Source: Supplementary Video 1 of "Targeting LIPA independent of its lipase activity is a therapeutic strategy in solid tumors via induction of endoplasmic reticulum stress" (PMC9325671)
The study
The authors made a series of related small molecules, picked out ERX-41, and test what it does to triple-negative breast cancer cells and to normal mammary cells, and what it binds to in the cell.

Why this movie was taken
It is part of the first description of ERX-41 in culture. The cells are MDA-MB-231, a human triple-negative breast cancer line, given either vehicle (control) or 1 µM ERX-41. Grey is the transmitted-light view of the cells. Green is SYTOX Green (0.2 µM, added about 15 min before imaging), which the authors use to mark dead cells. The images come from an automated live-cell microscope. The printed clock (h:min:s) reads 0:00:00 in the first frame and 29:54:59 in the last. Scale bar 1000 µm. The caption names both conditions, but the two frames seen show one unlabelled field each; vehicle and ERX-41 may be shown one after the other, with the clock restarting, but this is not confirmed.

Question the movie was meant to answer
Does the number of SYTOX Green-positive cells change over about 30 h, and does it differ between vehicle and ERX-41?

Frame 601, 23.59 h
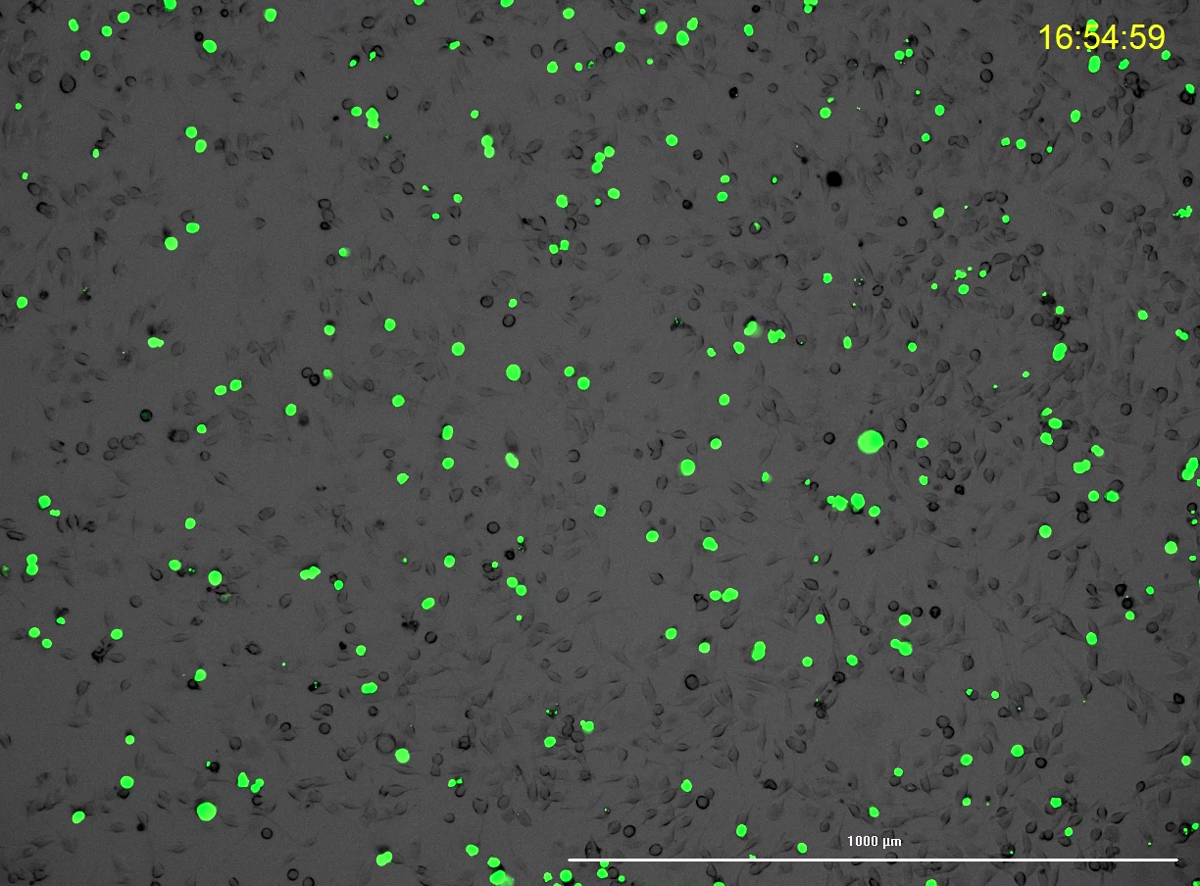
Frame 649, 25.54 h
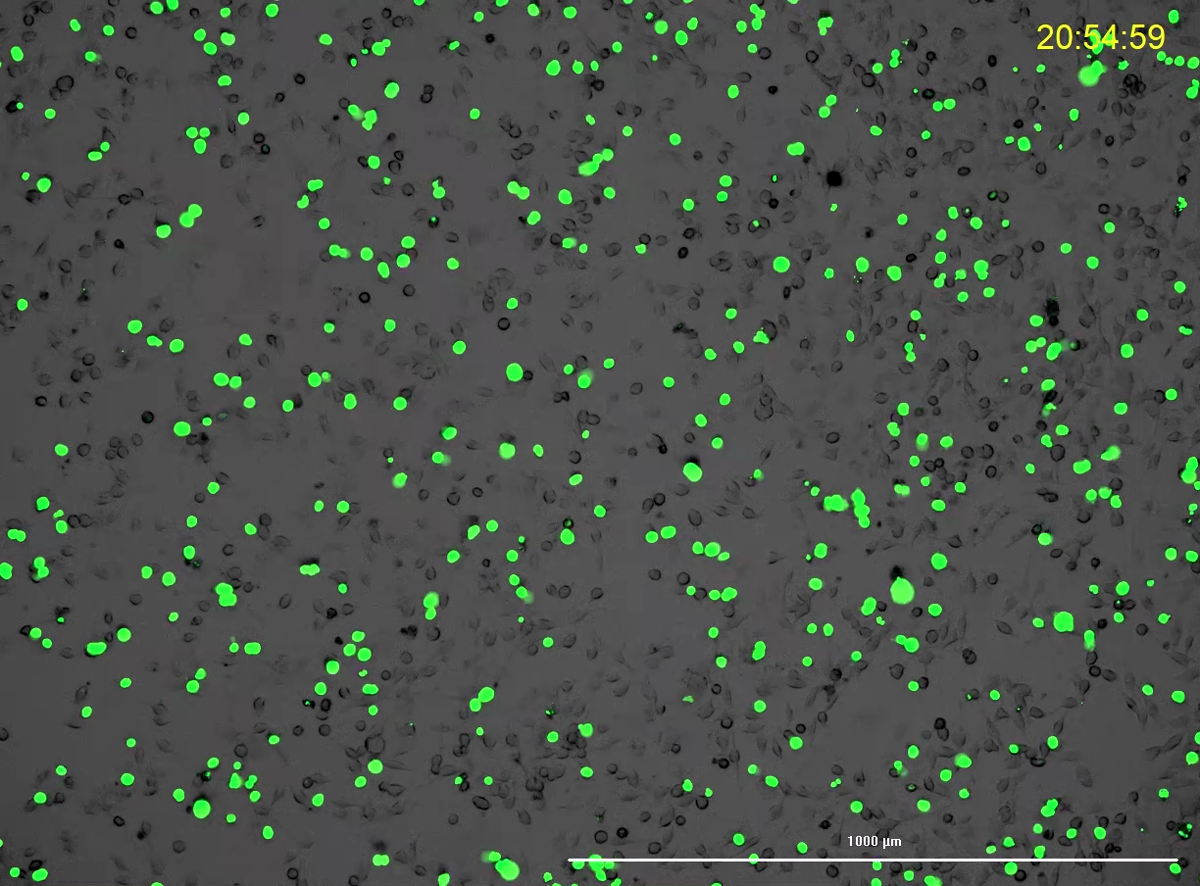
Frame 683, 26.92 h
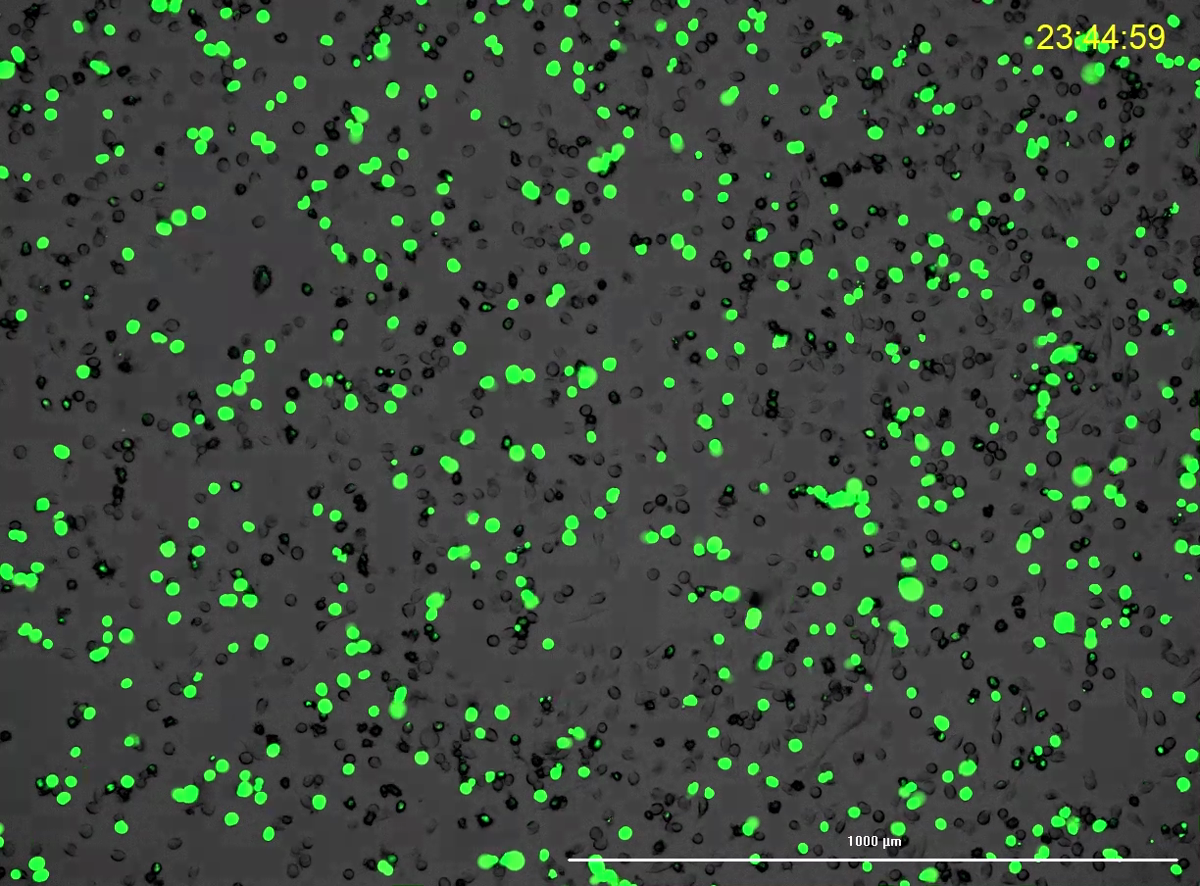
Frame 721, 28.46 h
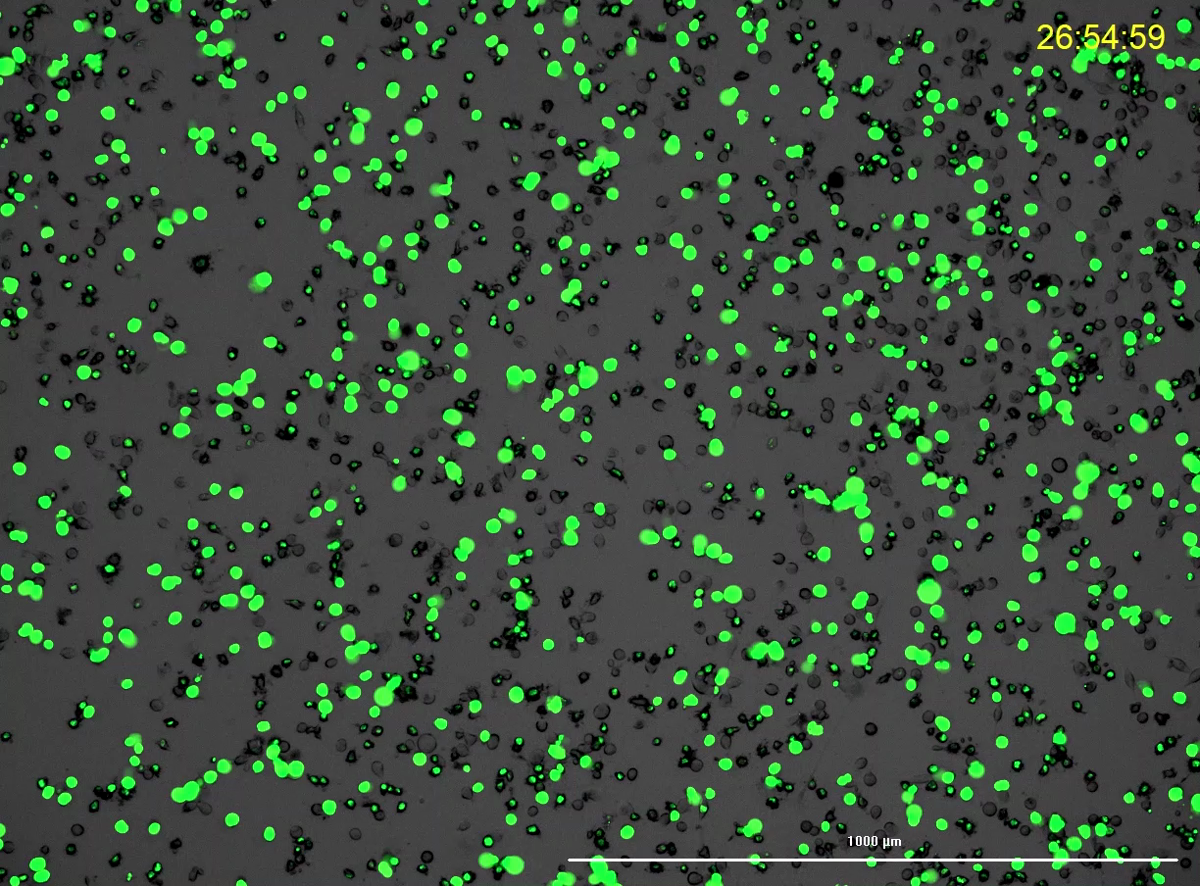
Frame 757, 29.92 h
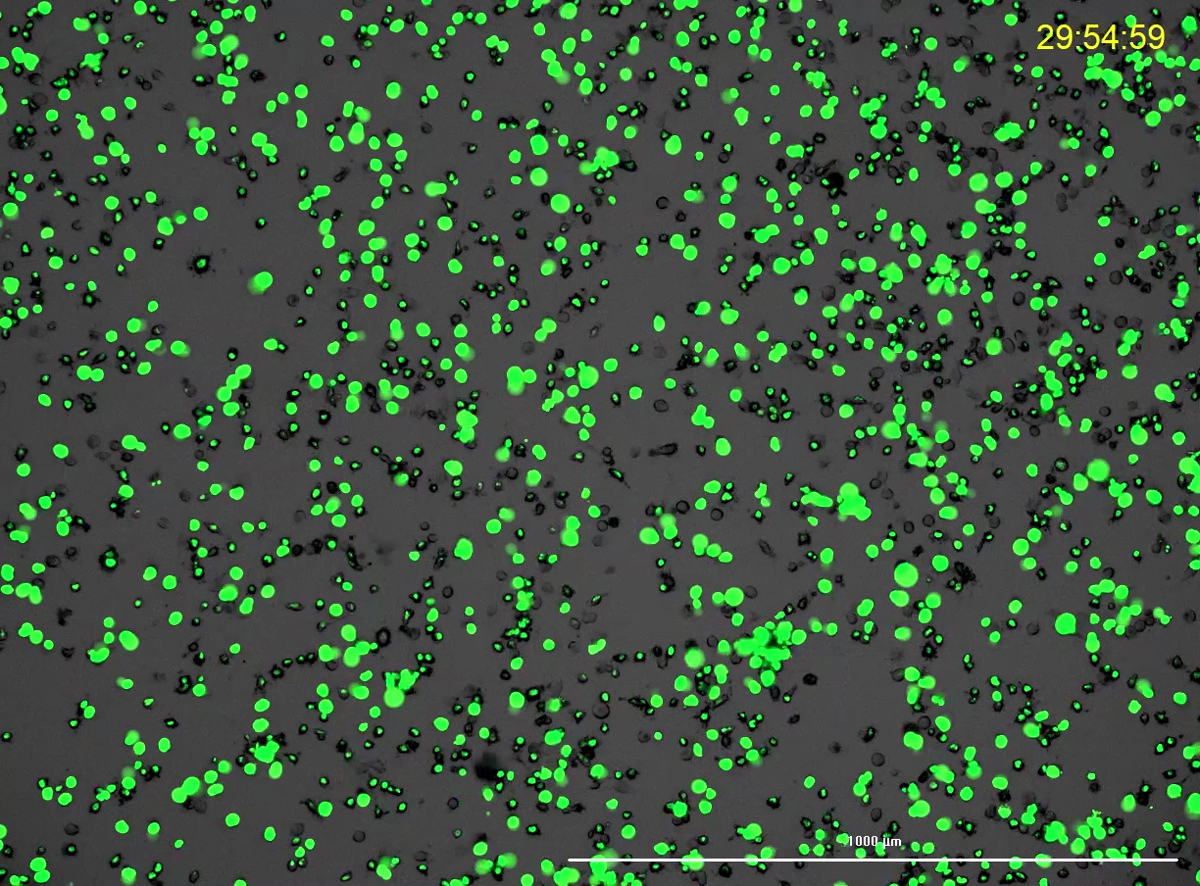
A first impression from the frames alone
Late-dying cells take a second form: small SYTOX specks in dark, shrunken, knobbly cells instead of whole-nucleus bodies. Seen: from about 10 to 22 h nearly every new death is a round, full-sized positive body. From about 22:40 dozens, later hundreds, of contracted dark cells gain a small speck that mostly stays much smaller than neighbouring full bodies for hours. The dark, optically dense body persists around the speck, whereas many earlier full bodies have little dark outline left. Known: lysed, swollen cells lose dry mass, while shrunken blebbing cells with condensed nuclei fit late apoptosis. Inference: one drug may kill by two routes, or a cell's state may set the route. A plain alternative is dye limitation: SYTOX was added once at 0.2 µM and DNA already exposed holds it, so late corpses could stain only weakly and show just their brightest core on a saturated overlay. Focus is less likely because full bodies keep their size alongside.

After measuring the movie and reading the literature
Drug deaths change form after plate-wide change
Cancer cells treated with ERX-41 change at about 22 hours from mostly becoming full, bright dead nuclei to mostly shrinking around a small bright core, but in the same hour untreated cells in the other field, nearly still for hours, start moving and round up, so a shared change in culture conditions may be what sets the form of death.

The cause is untested: no caspase, annexin, fresh-dye or constant-temperature data exist for this movie, and the one test it allows, whether brief motile windows at about 9.5 and 12 h also give small-form deaths, did not separate drug from vehicle.

The observation holds in one ERX-41 field. One hour after onset, about 283 of 372 new SYTOX bodies at 12.5-22 h are full-sized, against about 188 of 639 at 23-28 h; small ones go from about 74 of 372 to about 445 of 639. The late cells are dark, shrunken and knobbly around a small irregular green core. Vehicle never exceeds 6 such bodies per frame. The change is not absolute: full bodies fall by about a third, to 23-29 per hour, rather than stopping, and a quarter of 64 specks followed for 6 h become full. Early cells also darken and contract first, 5 of 5 in the strips, so a delay in the last step fits as well as a second route.

The first reader missed that the drug-free field changes too. Its cells crawl until about 7.5 h, are nearly still at 15-21 h, then restart: 1.0 px per 30 min at 20.5 h, 2.8 at 22 h, 8.1 at 24 h. They round up without dying. Background light starts to fall at about 21.6 h in both fields. The earlier arrest and its two brief recoveries are also shared, rho 0.91. This points to one disturbance across the plate. Heating or gas failure and recovery is a guess.

Small deaths rise clearly at 22.7 h, about an hour after the background changes. I think the shared change triggered the switch, at 0.6, because the timing agrees in 2 of 2 fields; but it is a single event. Against it, ERX-41 cells themselves hardly resume moving, vehicle rounding is unexplained by simple rewarming, and dark area in the drug field was already creeping up. Two routes set by drug time alone remain possible. Dye limitation is unlikely as the main cause, since old bodies keep growing, but may dim late bodies. Focus is unlikely; the sharpness test is weak on a saturated overlay.

The paper pools all dead cells and shows 0, 20 and 30 h, either side of the event. Nearest known, UV and cold shock deaths that switch form with temperature, makes this at most a new case. Vehicle survival leaves the drug's lethality standing, but late kinetics and death form in this movie are confounded. Deciding test: ERX-41 at constant 37 C and with a deliberate cooling and rewarming step, with a caspase-3/7 reporter and fresh dye.

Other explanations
(1) Two drug death routes set by cell state or drug time alone (first reader). For: small form rises only in the drug field; both forms side by side. Against: coincidence with a change in the drug-free field. Not excluded, since only one event exists. 0.2. (2) Dye limitation as main cause. For: one 0.2 uM addition; specks brighten slowly (peak 119 to 208 over 6 h) and a quarter become full. Against: 57 of 57 selected persistent old bodies as a group keep growing (median 132 to 212 px; integrated 18,066 to 29,262; overlay saturated, so lower bounds); full bodies still appear; the grey-channel form differs. A contribution to dimness is not excluded. 0.1. (3) Focus or display change. Against: full bodies keep size alongside, displacement changes in vehicle, green-edge sharpness is flat; but that edge test is weak on a saturated overlay and does not test the transmitted-light plane. 0.05. (4) Slower lysis of the same death, not a second route: 5 of 5 early strips pass through a dark contracted stage and some specks become full. This is compatible with the best account and cannot be separated from a second route. The remaining 0.05 is other.

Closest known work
Nearest opened: PMC4480731 (passages read): UV/cold-shocked COS7, L929 and B16F10 cells die by bubbling in the cold and switch to apoptosis at 37 C. Same: the form of death after one insult depends on conditions. Different: insult, bubble form and controlled temperature; in the present movie temperature is only a guess. PMC6994697 (passages read): dense blebbing death followed by rupture against low-density swelling death, told apart by phase imaging, caspase-3/7 and PI signal. Different: other drugs, no switch shared with a control field. PMC10657445 (passages read): in secondary necrosis, NINJ1 loss cuts LDH release but not SYTOX entry. PMC13023744 and PMC10854701 (passages read): ERX-41 apoptosis by annexin V (and caspase-3/7 in the former), no live death form. Openings only: PMC9001718, PMC3720612. Left as new: only the description, in one ERX-41 field, of a mid-course change in death form that coincides with a change in the vehicle field.

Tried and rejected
Against or unhelpful to my reading: small-form rise lags the background by about 1 h; full bodies continue at 23-29/h and total onsets rise; ERX-41 motility barely recovers; vehicle background-motility link over 8-16 h is weaker (rho -0.47) and includes a background dip near 15 h with no motility rise; brief motile windows and the 2-8 h motile period do not discriminate from vehicle; SUM-159 shows no change but is under-resolved. Rejected: frozen frames, because bodies appear and the clock runs during the arrest; focus, as unlikely but not fully excluded; dye exhaustion as sole cause.

